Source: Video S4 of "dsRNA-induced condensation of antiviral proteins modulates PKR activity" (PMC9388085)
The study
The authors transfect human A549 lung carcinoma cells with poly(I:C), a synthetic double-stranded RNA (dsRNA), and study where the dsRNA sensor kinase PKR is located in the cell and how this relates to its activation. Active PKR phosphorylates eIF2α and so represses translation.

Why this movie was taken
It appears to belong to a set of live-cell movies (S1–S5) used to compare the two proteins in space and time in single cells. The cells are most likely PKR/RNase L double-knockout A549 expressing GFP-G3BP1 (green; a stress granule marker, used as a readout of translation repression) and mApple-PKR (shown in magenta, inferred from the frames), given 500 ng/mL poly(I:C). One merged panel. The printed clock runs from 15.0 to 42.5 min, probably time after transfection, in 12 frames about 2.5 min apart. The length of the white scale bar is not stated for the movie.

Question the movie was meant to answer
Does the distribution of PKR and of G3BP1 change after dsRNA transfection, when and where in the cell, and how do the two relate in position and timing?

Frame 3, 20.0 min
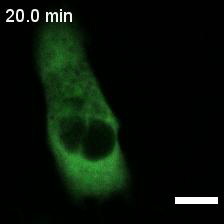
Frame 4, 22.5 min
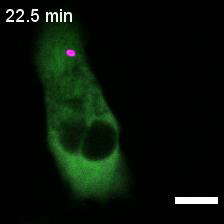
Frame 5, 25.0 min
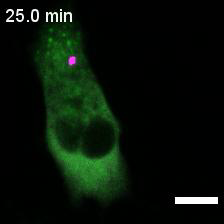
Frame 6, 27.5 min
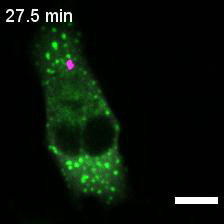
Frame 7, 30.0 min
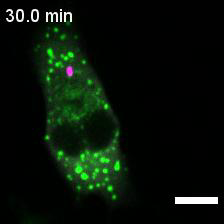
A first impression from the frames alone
Granules switch on within one frame in a region with no visible PKR cluster. Seen: G3BP1 opposite the cluster is smooth at 25 min and crowded with granules at 27.5 min, with no second PKR cluster and only an mApple haze there. Known: G3BP1 condensation has a threshold in free mRNA, and phospho-eIF2α blocks eIF2B. Inference: a diffusing signal or active dispersed PKR is enough to trip this region, so a local cluster is not needed where granules form. Whether the distant cluster is the source is unknown.

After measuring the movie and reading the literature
Stress granules start near PKR cluster, then spread
After double-stranded RNA enters this cell, stress granules appear first on the side holding the bright PKR cluster and one frame (2.5 min) later on the far side of the nucleus where no cluster is visible, a spreading pattern the source paper already describes and cites this movie for.

The question was whether stress granules appear within one frame in a part of the cell with no visible PKR cluster, and what that implies.

The observation is real. On the side of the nuclei away from the cluster, G3BP1 is smooth through 25 min and crowded with granules at 27.5 min: texture stays at 4.1-5.7 units for five frames, then reaches 17.8 and 26.4. The granules persist, and no frames are repeated. No PKR focus precedes them there; a copy of the real cluster would have been seen at a tenth of its brightness, but not reliably below 5-7%.

What the finding leaves out changes its meaning. At 25 min the PKR side already had granules: counts in the near, middle and far thirds were 8, 2 and 0, then 16, 17 and 27 one frame later. The far side is the later half of a near-to-far sequence, and it lags although it holds more G3BP1.

The order is clear in five of seven cells at every threshold tried, marginal in one and absent in one, sm06, where granules appear all round in one frame although the focus is at the edge. Movies S1-S5 were picked by the authors to show the effect, so five of seven is not a frequency. The test identifies a side of the cell rather than a point, and a tile-by-tile onset map gave only weak correlation with distance. In sm05 a second focus appeared one frame before the far side filled.

The best explanation is that PKR active at or near the focus produces a spreading signal, presumably phospho-eIF2alpha. This is inferred: no movie measures translation, phosphorylation or RNA entry. Kinase-dead PKR makes foci without granules (Fig. 4H), so kinase activity is needed, but that does not show where it acts. The reader's claim that a local cluster is not needed holds for visible clusters in this cell; separate RNA entry sites or faint foci remain open. Dispersed active PKR alone does not predict the side on which granules begin.

The paper already reports this, citing Movies S1-S5, with the same diffusion idea and the same caveats; Fig. 5C plots the distances. Zappa et al. find eIF2alpha not enriched in clusters and phospho-eIF2alpha around them, compatible with signalling outside the focus.

What is left is the range of lags, from one frame to about 22 min, whose long end is a single cell. The finding is sound and ordinary for this paper.

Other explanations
1. Successive dsRNA entry sites, or PKR foci too faint or out of plane on the far side: about 22%. For: sensitivity ends at 5-7% of the cluster; second visible foci do appear, in sm05 at 42.5 min near the middle of the cell, one frame before the far side fills, and in sm03 at 50 min, after it fills; the paper cannot rule out either. Against: no far focus precedes far granules in sm04; the first granules are on the cluster side in 5 of 7 cells.

2. Dispersed active PKR everywhere, translation arrest uniform, only condensation timing differing by region: about 11%. For: sm06 simultaneous; a minority of cells, under 10% by Fig. 5B, make granules before a visible focus. Against: it does not predict the side; in sm04 the far side has more G3BP1 (about 80 against 58 green units) yet lags.

3. Display, focus or compression artefact: about 2%. Against: granules persist and coarsen to 42.5 min; no duplicated frames.

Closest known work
PMC9388085 (source; opened): same movie, observation, explanation and caveats. What is left is only the per-cell lag and the PKR detection limit measured here.

PMC9086502 (Zappa et al. 2022; opened by passages): in H4 cells eIF2alpha is not recruited into PKR clusters, phospho-eIF2alpha decorates their periphery, and disrupting clusters increases eIF2alpha phosphorylation. Compatible with signalling outside clusters; the passages read describe no granule front.

PMC11234502 (review; opened by passages): sets the two views of dRIFs, activating or inhibitory, side by side.

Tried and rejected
Tile-by-tile onset versus distance: weak correlations and onsets before the cluster existed; went against a smooth front and is not used for it. First blob detector: thresholds set by cell edges, missed granules plainly visible; discarded. Replaced by a weaker-curvature blob detector calibrated on pre-cluster frames. Earlier claim of 6 of 6 cells narrowed to 5 of 7 after adding sm06 and varying the threshold. Distances assume a 10 um bar.

